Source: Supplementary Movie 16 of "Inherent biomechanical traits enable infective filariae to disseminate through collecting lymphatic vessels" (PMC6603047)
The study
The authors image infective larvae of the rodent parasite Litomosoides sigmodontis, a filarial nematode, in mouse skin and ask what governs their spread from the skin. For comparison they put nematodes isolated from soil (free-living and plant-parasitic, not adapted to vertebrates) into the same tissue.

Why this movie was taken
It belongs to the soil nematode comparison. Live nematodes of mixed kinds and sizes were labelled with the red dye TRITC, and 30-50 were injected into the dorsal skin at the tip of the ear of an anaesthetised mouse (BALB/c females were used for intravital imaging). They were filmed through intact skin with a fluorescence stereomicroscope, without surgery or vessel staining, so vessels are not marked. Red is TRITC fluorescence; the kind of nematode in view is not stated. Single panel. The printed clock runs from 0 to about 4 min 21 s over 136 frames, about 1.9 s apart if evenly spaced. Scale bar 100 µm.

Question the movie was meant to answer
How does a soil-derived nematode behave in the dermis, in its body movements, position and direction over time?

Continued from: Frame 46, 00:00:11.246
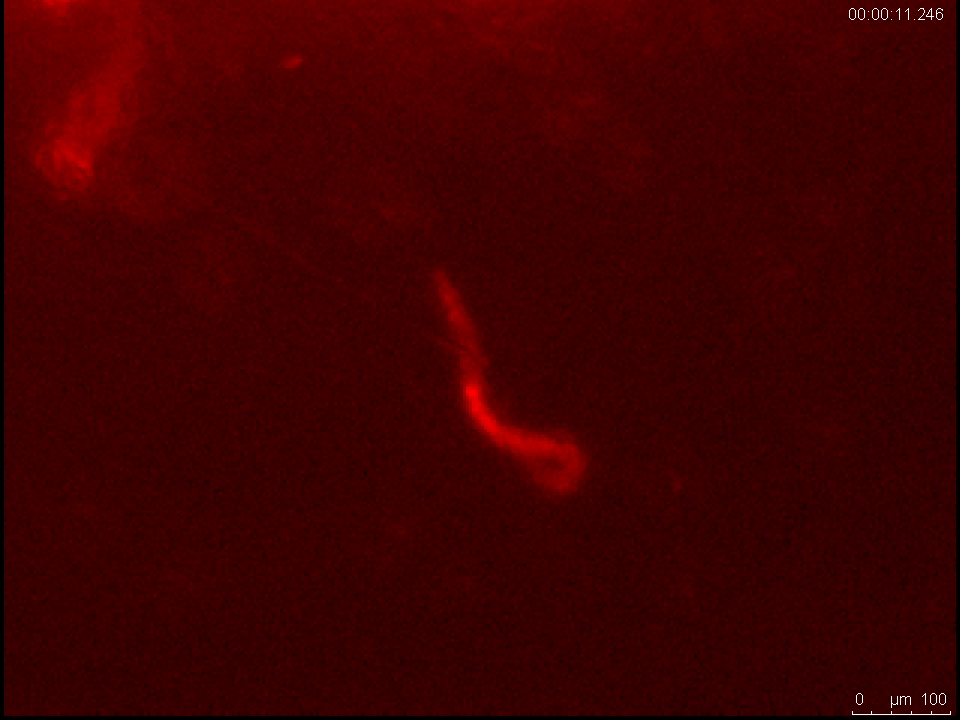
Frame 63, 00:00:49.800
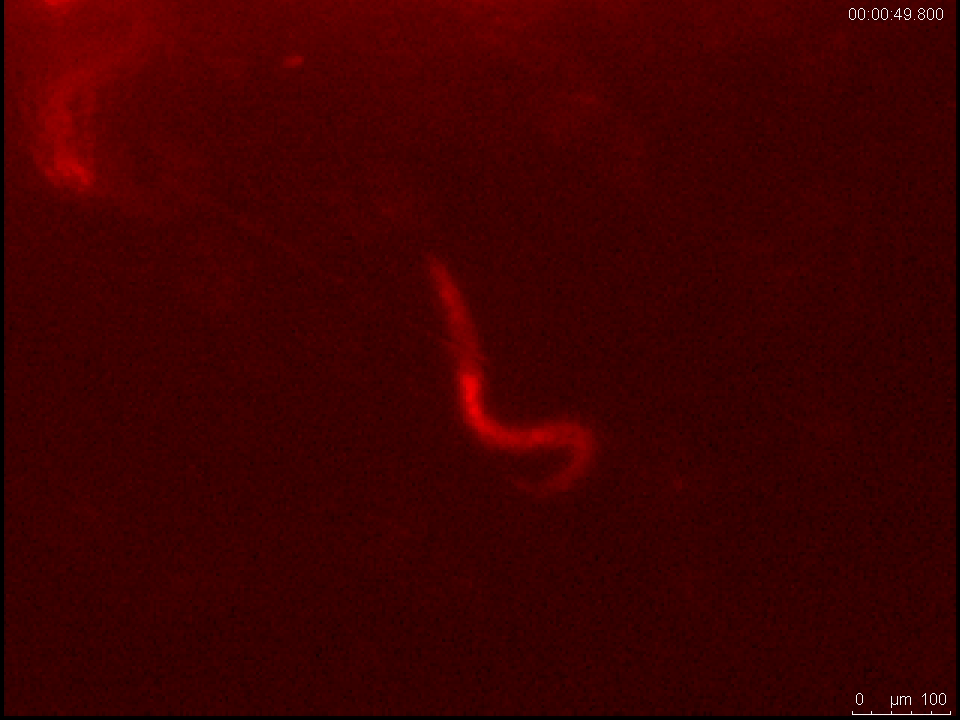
The nematode has nearly stopped: its lower end stays rolled into a blurred knob until about 13 s, then opens over roughly another second, and the body settles into a shallow S. The upper tip holds the ground it gained, within about 15 µm, and the mid-body barely shifts. The lower end opens into a hook curving the same way as before, so the earlier small hook was probably the shrunken ring. This slow release contrasts with the quarter-second flips before it and suggests that muscle is relaxing rather than beating. Traced along this open shape the worm measures about 0.37 mm, so my 0.3 mm figure missed length hidden by folding or tilt.

Once it has settled, sampling slows to about one image every 15 s, and the images at 19, 34 and 50 s show the same posture. The worm most likely stayed still, although brief movements between samples would be missed. It came to rest while recording was still fast, so the sparse sampling did not create the stop. Fatigue, a quiescent state, an effect of light on the labelled worm or confinement are all possible; one maintained curve does not show paralysis. The signal drops sharply where faint oblique strands cross the body and stays dimmer beyond, so overlying tissue or hair may shade the upper half, adding another possible cause of the uneven brightness.

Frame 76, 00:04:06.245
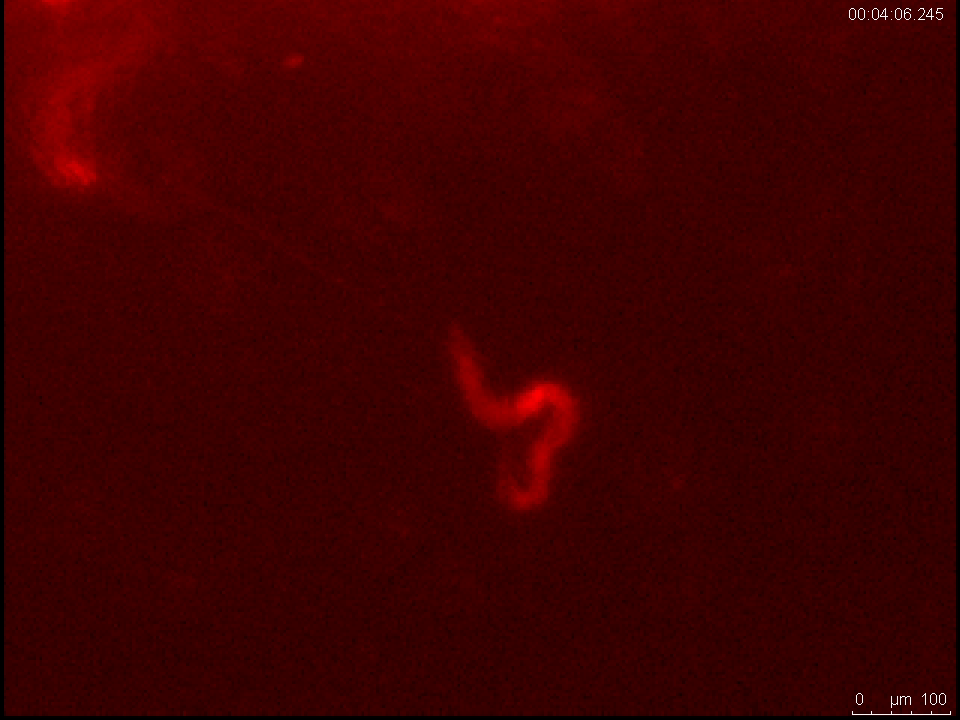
The nematode spends about two and a half minutes almost motionless, then slowly resumes bending and loses ground. Repeated samples show the same shallow S until 3:08, with only one small adjustment, between 1:20 and 1:36, making stillness likelier than moving and returning, although 15 s sampling could miss brief twitches. By 3:23 its lower end is curled tighter; by 3:54 the hook is deeper, and by 4:06 the body is a compact zigzag. It was therefore resting or restrained, not permanently paralysed or wedged. Movement returned while sampling was still sparse, so the return to fast recording did not wake it. The distant labelled strand kept changing through the same stillness, so whatever quieted this worm did not immobilise everything labelled in the field.

What released it is not visible. *C. elegans* in liquid alternates swimming with quiescent periods of several minutes (PMC2834598), but fatigue or recovery from light exposure fit too. The upper tip retreats about 75 µm, roughly along the track its own body occupied, while the lower end stays nearby. The traced length was still about 0.37 mm at 3:54, so alternating muscle contractions probably pack the same body into deeper bends rather than carry it away. The bright stretch still begins about 120 µm behind the upper tip although that part has moved, which weakens my suggestion of fixed overlying shade and again favours uneven dye or a depth difference.

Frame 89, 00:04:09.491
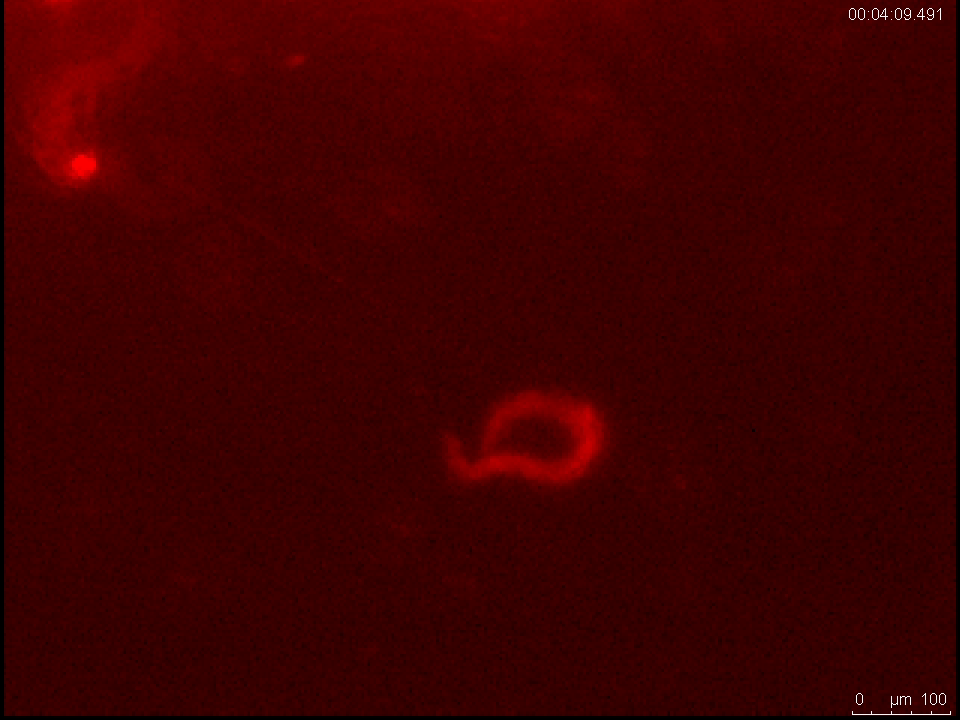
The nematode is working in short bouts, quick posture changes separated by holds, and remains in the same patch of dermis. Within 0.5 s the compact zigzag passes through a crossed loop and opens into one broad U. The lower tip's hook then relaxes over roughly another second, and the worm holds the U for at least a second more, probably by sustained contraction along the inner side. This is much slower than its opening thrash.

In the last 0.5 s the U collapses in two steps. First the mid-body folds more sharply and the lower third bends the opposite way, while the upper half hardly curls; 0.25 s later the upper half rolls inward and its tip has been pulled back about 115 µm. The lower part thus acts before the upper, but no single bend can be followed from one to the other, so this need not be a wave running that way; separate local contractions fit as well. The lower tip swings out some 25 µm and returns to within about 10 µm, and the main bend shifts only slightly, so this is mostly recoiling, not reverse travel. Traced length remains near 0.35 mm. Room to curl again argues against a firmly gripping matrix.

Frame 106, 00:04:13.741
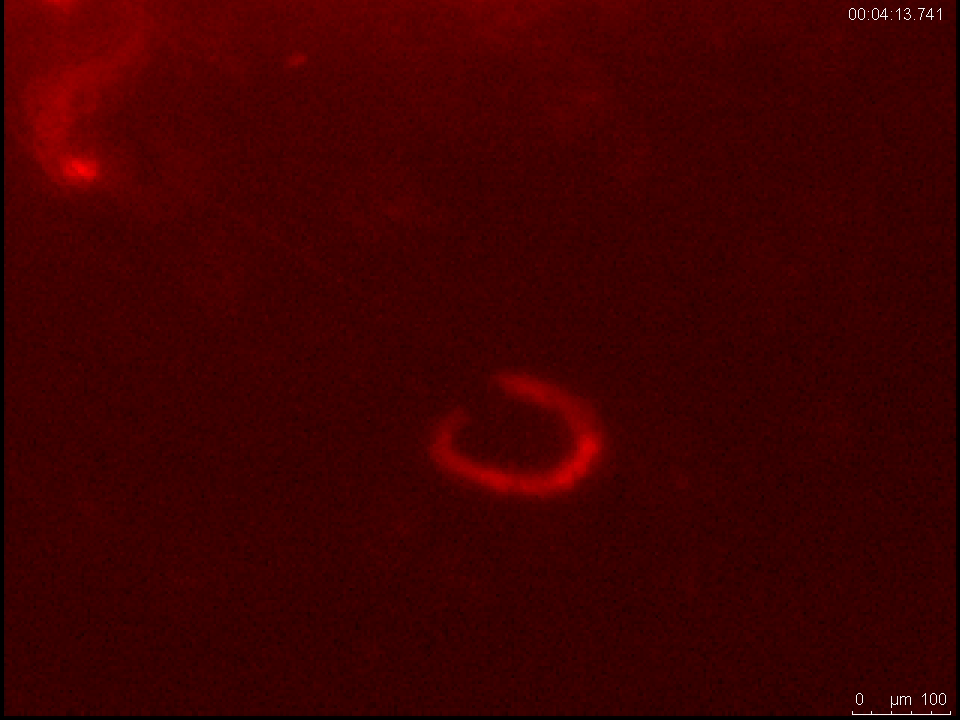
The nematode ends its pause and now beats without a hold, changing shape almost completely every 0.25 s for more than four seconds, yet it goes nowhere. Its two halves behave differently. The upper half stays bent toward the same side, swinging between a tight spiral, a closed ring about 75 µm across, a teardrop and an open C as its curl tightens and loosens. The lower third alternates: a bend to the opposite side keeps appearing there, strong enough at times to make an S, then gives way to a smooth curve.

In some pairs of images, though not all, the opposite bend lies 10-20% of a body length nearer the lower end in the second, as a contraction wave running from upper to lower end would produce. The beat is too fast for this sampling: similar spirals half a second or more apart have quite different shapes between them, so no frequency can be trusted.

A steady one-sided curl in the upper half would weaken the alternating sideways push that gives thrust, adding to poor grip. The upper tip ends about 75 µm back outward, but the main bend is within about 10 µm of its start. Crossing over itself so freely again suggests a loose space, with muscles working but little purchase.

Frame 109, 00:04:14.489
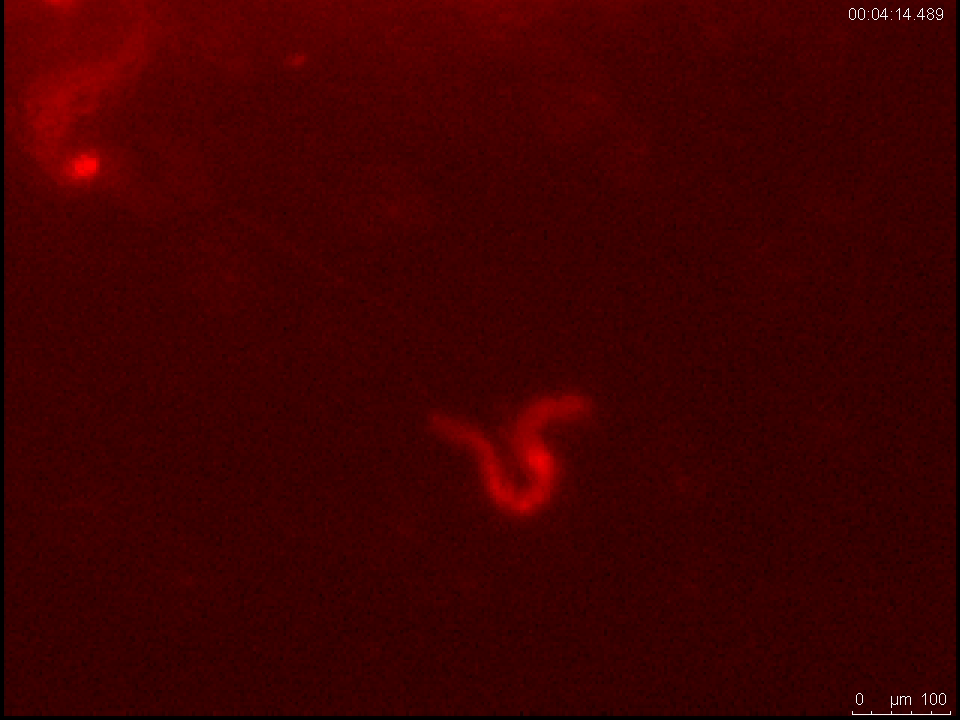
The nematode's upper end now joins the alternation, so a wave appears to run along its whole body, yet it still does not travel. Within 0.25 s the broad C becomes a zigzag as mid-body muscle pulls the opposite way. Over the next 0.5 s that opposite bend shifts roughly 100 µm toward the lower end, the inward bend of the upper half follows it, and the upper tip flips from curled in to flared out. These ordered shifts point to contraction passing from upper to lower end at about 1 Hz, although the first bend appeared between samples and aliasing remains possible.

This is the clearest wave so far, and it runs in the direction hinted at by the opposite bend's smaller shifts during the coiling. The upper half's one-sided curl was therefore temporary. Such a wave should push the worm upper end first, but the upper tip mainly swings sideways and the body's bulk moves only some 20 µm. Poor purchase thus remains a better explanation than a failure to alternate.

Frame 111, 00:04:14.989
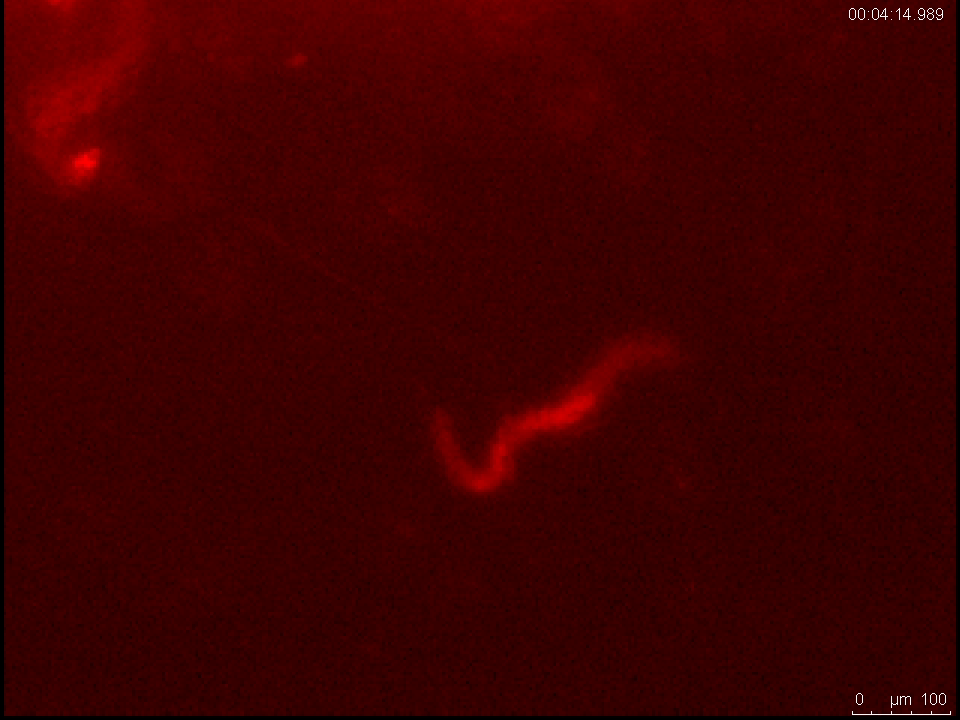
The nematode keeps sending bends from its upper toward its lower end, and this stroke throws its upper half outward while the lower end stays in place. In the first 0.25 s the upper tip shoots out about 90 µm as the fold opens; in the next it barely moves. The small opposite bend near the lower end disappears, the main bend shifts about 40 µm along the body toward that end, and an opposite bend then forms mid-body, close to where the main bend had been. Reversal at one body site within 0.5 s suggests that opposing muscle bands alternate at roughly 1 Hz, supporting the earlier wave reading.

The bright stretch moves some 65 µm in the direction the wave should push, but the lower tip stays within about 10 µm, so this is still mostly unfolding. The main bend also slips about 45 µm through the tissue, again suggesting incomplete grip. Only if the lower end follows would this become travel.

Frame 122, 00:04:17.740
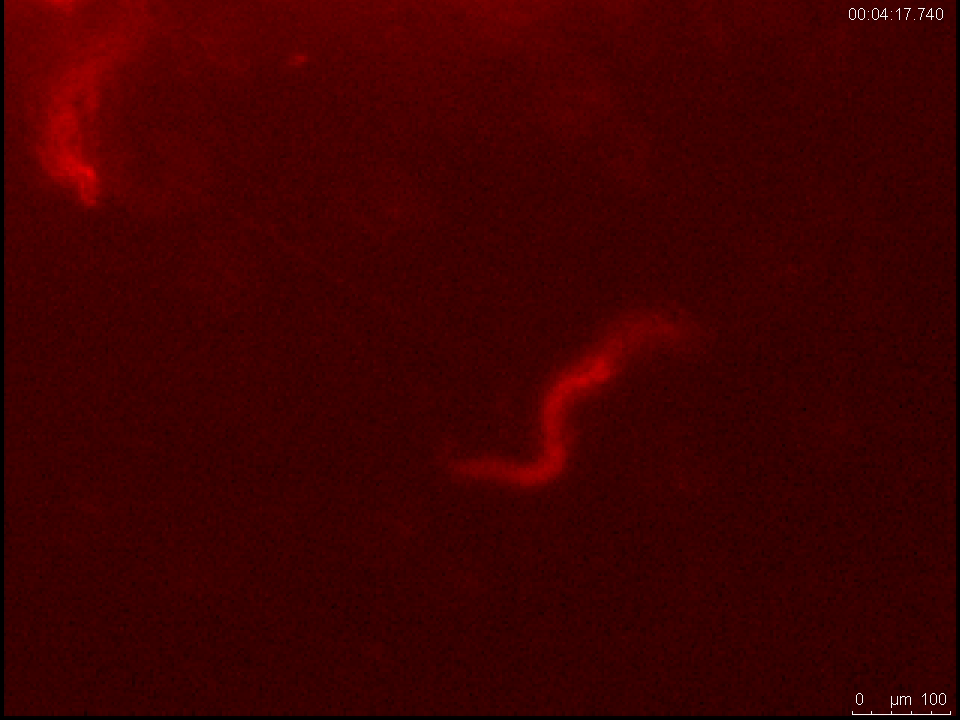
The nematode keeps beating its upper end while its lower end fails to follow, so the last stroke did not become travel. Over 2.75 s the bright stretch and upper tip advance some 25-45 µm, but the lower tip swings about 60 µm sideways and gains no ground in that direction: the body has mainly opened out.

The upper end flips from side to side roughly once a second, fitting alternating muscle bands, though sampling could hide faster beats. The lower bend loosens, straightens out and re-forms on the same side, without a visible reversal. I may therefore have overstated a wave running the whole length; contraction perhaps fades toward the lower end, or the upper end bends independently. Either would limit thrust, in addition to poor grip.

While straight, the body looks only about 0.30 mm long, so some curvature or tilt probably lies in depth. The distant labelled patch narrows into a bent strand, strengthening the case for a second live worm.

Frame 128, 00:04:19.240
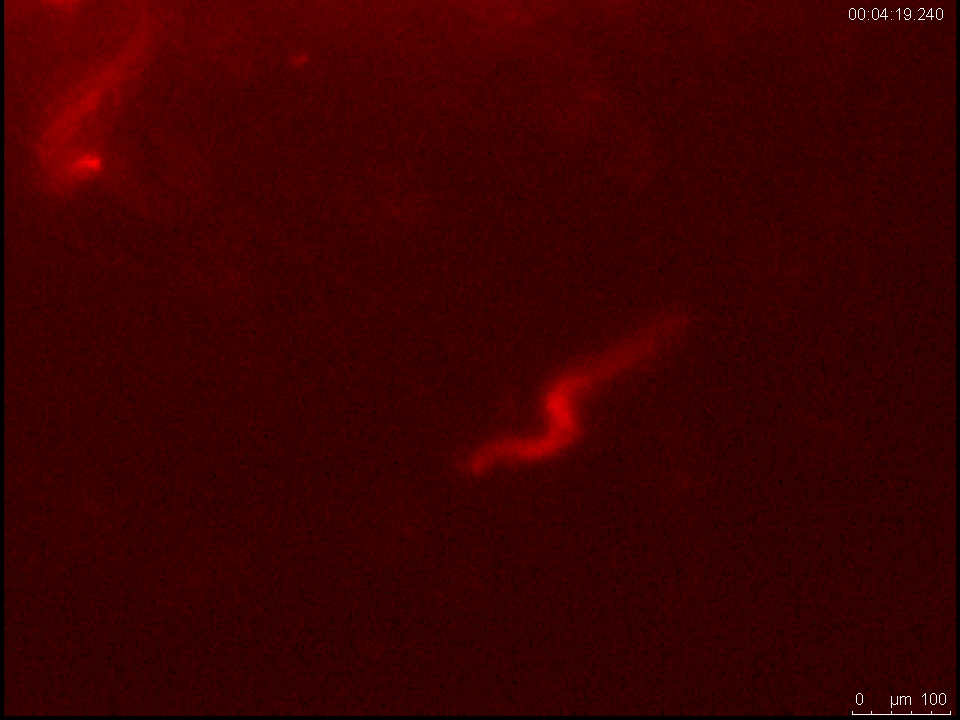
The nematode finally reverses the bend in its lower end, showing that muscle there can alternate too, but it still does not travel. For about a second the lower tip stays within roughly 15 µm while the upper end flexes one way, the other and back. That supports a beat near 1 Hz, though a faster one could be aliased. Then, within 0.25 s, the lower end flicks into a hook facing the opposite way, which weakens my suggestion that contraction fades toward this end. No bend can be followed continuously into the hook, so it could be the delayed arrival of a wave or a separate local contraction.

The lower tip moves about 30 µm toward the upper end, but the upper tip draws back about 25 µm from its farthest reach. The worm is gathering itself into tighter bends, probably with some tilt into depth, since it looks only 0.30 mm long. Poor purchase remains the better explanation. The distant strand also pulls its tip back some 40 µm, favouring a second live worm.

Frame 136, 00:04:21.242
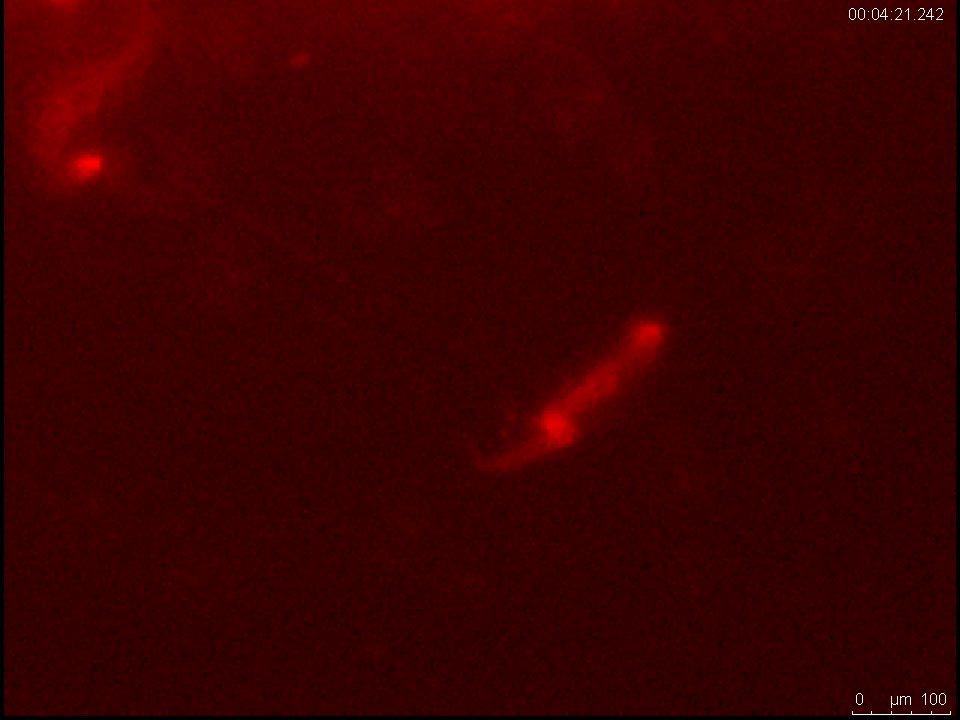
The nematode now beats its whole body from end to end, yet still goes nowhere. It swings between deep zigzags with bends at both ends, traced at about 0.35 mm, and nearly straight postures that look as short as 0.22 mm. A body cannot lose a third of its length that fast, so the missing bends must lie in depth. Nematodes bend mainly dorsoventrally, so the worm is probably rolling about its long axis, which would also need loose surroundings. New bright spots at the upper tip and the lower third fit segments seen end-on. The upper end reverses within 0.25-0.5 s, so my 1 Hz estimate may be too low.

The lower tip finishes within about 10-15 µm of its start, and the upper tip about 35 µm back. In this recording, then, muscle and motor control still work after four minutes, but bending yields no sustained travel. Poor grip remains the likeliest reason. Lack of adaptation to vertebrate tissue is a weaker one, since a fraction of TRITC-labelled soil nematodes is reported to migrate through mouse dermis and enter lymphatics (PMC6978462).

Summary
The nematode moves by contracting dorsal and ventral muscle bands alternately against a pressurised body cavity and elastic cuticle. Bends become travel only if the flanks can push on the surroundings. From 0 to 4 s this worm, about 0.37 mm long, thrashes between S, zigzag and coil, often changing shape within 0.25 s. It then works in bouts, holding a fold for about 2.5 s before 7.3 s, coiling, and uncurling by 11 s. It relaxes into a shallow S by 0:14 and is nearly unchanged in samples 15 s apart until 3:08. By 3:23 the lower end has tightened, and by 4:06 the body is a zigzag. From 4:09 to 4:21 it beats without a hold, with some bends passing from upper to lower end. Averaged over many postures, and allowing for a field shift near 3.7 s, the body's centre wanders about 65 µm at most and is back within about 15 µm of its opening position between 4:06 and 4:14. Muscle and motor control therefore work, but slipping bends and free coiling suggest poor grip, probably in a loose or fluid-filled space.

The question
Largely answered for this one worm. It bends vigorously but intermittently and remains in one patch of dermis. In its last seven seconds its average position lies only about 50 µm, less than a sixth of a body length, from that in the first four. Comparing the first and last images alone suggests about 120 µm, but that mostly reflects posture. It follows no sustained direction: the advance near 2.5 s is lost in the coil at 2.996 s, the ground held from 11 s is lost by 4:06, and the body axis ends turned by roughly 90° without a path in that direction. Coils at 2.996 s and around 4:13 show local room to move. This worm cannot stand for soil nematodes in general: a fraction of labelled soil nematodes is reported to migrate through mouse dermis and enter lymphatics (PMC6978462). Confinement in a space left by the injection would fit, but that space is not visible. Head, species and depth are unknown, and no adapted larva is shown here.

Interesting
First, the worm holds one shallow curve for over two and a half minutes, then resumes. It stopped during fast recording and began to stir by 3:23 while images were still sparse, before fast recording returned. Recovery from light exposure is therefore possible: in related work labelled filarial larvae were harmed by light, FITC with blue light especially, and TRITC was chosen to reduce this (PMC6978462). Yet a distant labelled strand kept changing shape through the same interval under the same light. A natural quiescent state fits too, since *C. elegans* in liquid alternates swimming with quiescence lasting several minutes (PMC2834598); fatigue or temporary confinement are not excluded. I am fairly sure of the stillness, not of its cause. Filming labelled and unlabelled worms with and without shuttered light, in skin, buffer and gels, would help separate these.

Second, the body appears as short as 0.22 mm in nearly straight postures, although it traces at about 0.37 mm. It probably bends in depth, perhaps by rolling about its long axis. I am confident that length is hidden, less so of rolling. The posture also changes almost completely between images 0.25 s apart, so the true beat may be faster than the roughly 1 Hz it sometimes appears. Fast volumetric imaging with a mark on one flank would test both.

Third, the distant strand coils, stretches and changes shape in nearly every image but stays near its site. It is probably a second live worm, also failing to travel, although it lies near the field's edge and is only partly seen. Refocusing there and tracking many worms alongside labelled collagen and injected fluid would show whether pockets or matrix limit both.

